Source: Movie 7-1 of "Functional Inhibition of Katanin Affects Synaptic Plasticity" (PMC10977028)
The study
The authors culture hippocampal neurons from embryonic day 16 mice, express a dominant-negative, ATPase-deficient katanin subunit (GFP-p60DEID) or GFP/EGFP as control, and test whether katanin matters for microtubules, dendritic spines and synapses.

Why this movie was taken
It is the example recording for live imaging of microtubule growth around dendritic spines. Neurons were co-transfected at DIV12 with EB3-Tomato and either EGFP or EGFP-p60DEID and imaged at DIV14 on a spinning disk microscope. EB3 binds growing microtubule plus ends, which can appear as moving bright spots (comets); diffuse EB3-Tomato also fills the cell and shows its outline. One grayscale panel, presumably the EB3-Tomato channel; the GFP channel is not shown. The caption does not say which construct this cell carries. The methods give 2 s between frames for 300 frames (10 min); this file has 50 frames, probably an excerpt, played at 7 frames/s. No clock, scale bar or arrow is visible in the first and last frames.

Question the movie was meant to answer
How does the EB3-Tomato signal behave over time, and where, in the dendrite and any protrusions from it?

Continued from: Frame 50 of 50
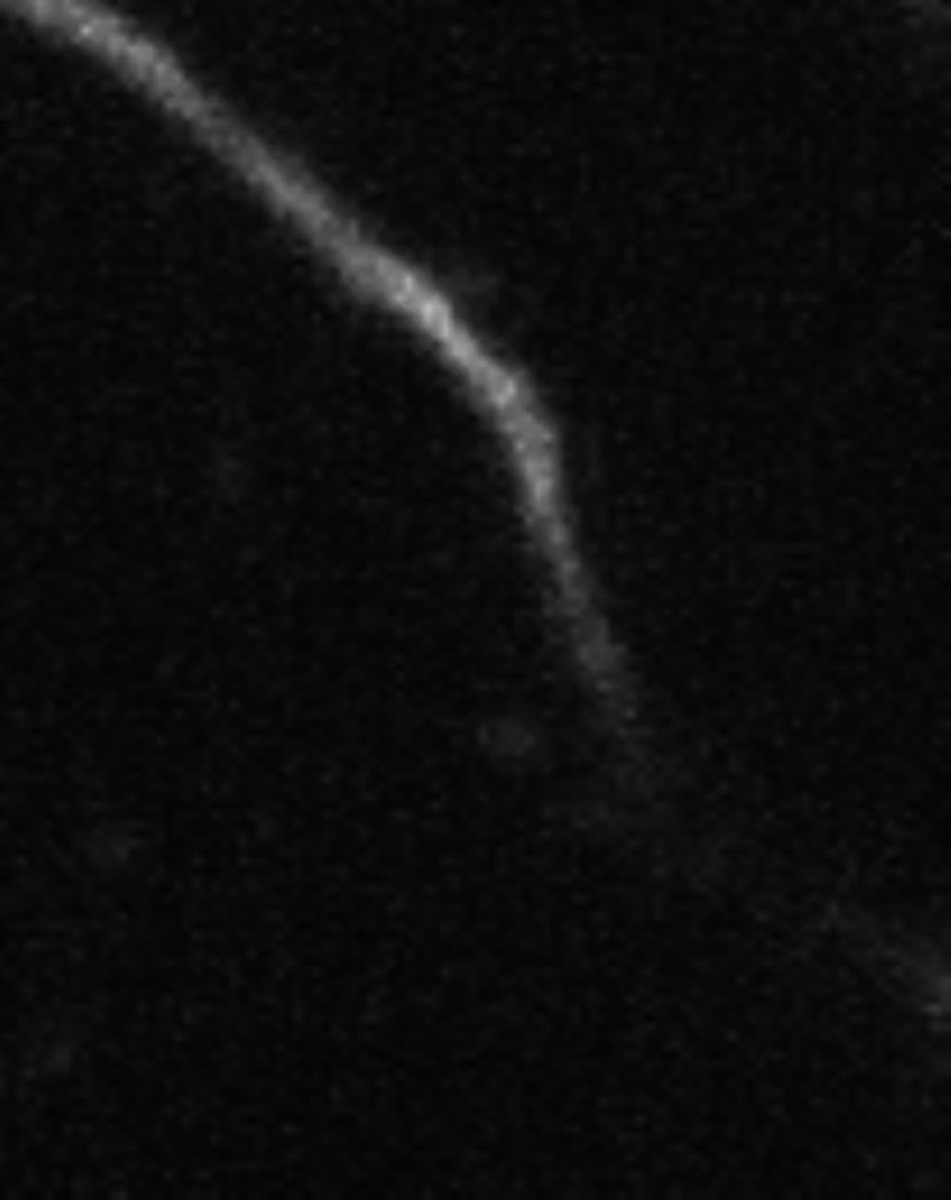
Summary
The dendrite keeps a microtubule bundle in its shaft, where some plus ends grow while others pause or shrink. EB3 marks an end only during polymerisation, so a lost comet does not mean a lost microtubule. Times assume consecutive frames 2 s apart.

One end probably grew along the shaft to the outer corner of the bend at 0–14 s (frames 1–8). EB3 then moved outward along a dim protrusion that was already there, at 16–26 s (9–14), and faded to background by about 54 s (28). Other ends grew toward the bend well back in the shaft, weakly at 4–22 s (3–12), clearly at 32–48 s (17–25) and at 86–98 s (44–50), by about half a shaft width per frame. In the opposite direction, an end grew from the dim stretch past the bend into the bend at 50–72 s (26–37). A faster run away from the bend, past the wisp, followed at 78–88 s (40–45), probably the same end, although crowded frames 38–39 leave this open.

The dendrite also bent, swelled and straightened reversibly. The wisp, probably a spine or filopodium, came and went without visible EB3 entry.

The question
EB3-Tomato fills the shaft throughout, with brighter spots that travel at fairly steady speed and then disperse. Most clear travel is within the shaft: several ends move toward the bend and at least one away from it, and opposite ends meet at the bend (frames 37–39) and behind the wisp (frames 44–47). Weaker spots beside the wisp fluctuate or overlap without a secure path.

Outside the shaft, frames 9–14 give the only plausible protrusion entry. EB3 reached the corner along the shaft, left it as a distinct spot and travelled out to where a dim protrusion had been visible in frames 2–5, which favours a growing microtubule entering an existing spine or filopodium. A moving protrusion filled with soluble EB3-Tomato is less likely but not excluded. The wisp shows no entry, even when ends reach its base in frames 43 and 49. One cell of unknown construct, without a comparison, cannot show katanin's effect.

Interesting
1. Plus ends grow both ways in one stretch of dendrite, mostly toward the bend. Confidence in both directions is fairly high. In other mature vertebrate dendrites dynamic microtubules are mostly plus-end-out (PMC12718633), so the bend probably lies away from the soma, as the thinning shaft also suggests. Recording the soma's position and longer kymographs would test this.

2. One end left the shaft at the bend, where its straight path met the outer corner, whereas ends reaching the wisp's base ran past or stayed in the shaft. Growth direction, base geometry or local actin could bias entry; chance is equally possible with so few approaches. Confidence in the entry is moderate, in the cause low. Imaging EB3 with membrane and actin markers over many approaches, then perturbing actin, would test it.

3. The bend sharpens and relaxes repeatedly (frames 7–12 and 38–43), and a shoulder further back comes and goes, with EB3 moving on from it in frames 44–50. Microtubule pushing, actomyosin tension or passing organelles could deform the dendrite. The shape changes are fairly certain, their cause is not. Imaging membrane, tubulin and organelles in z-stacks, with brief myosin inhibition or microtubule-growth block, would separate these causes from focus drift.

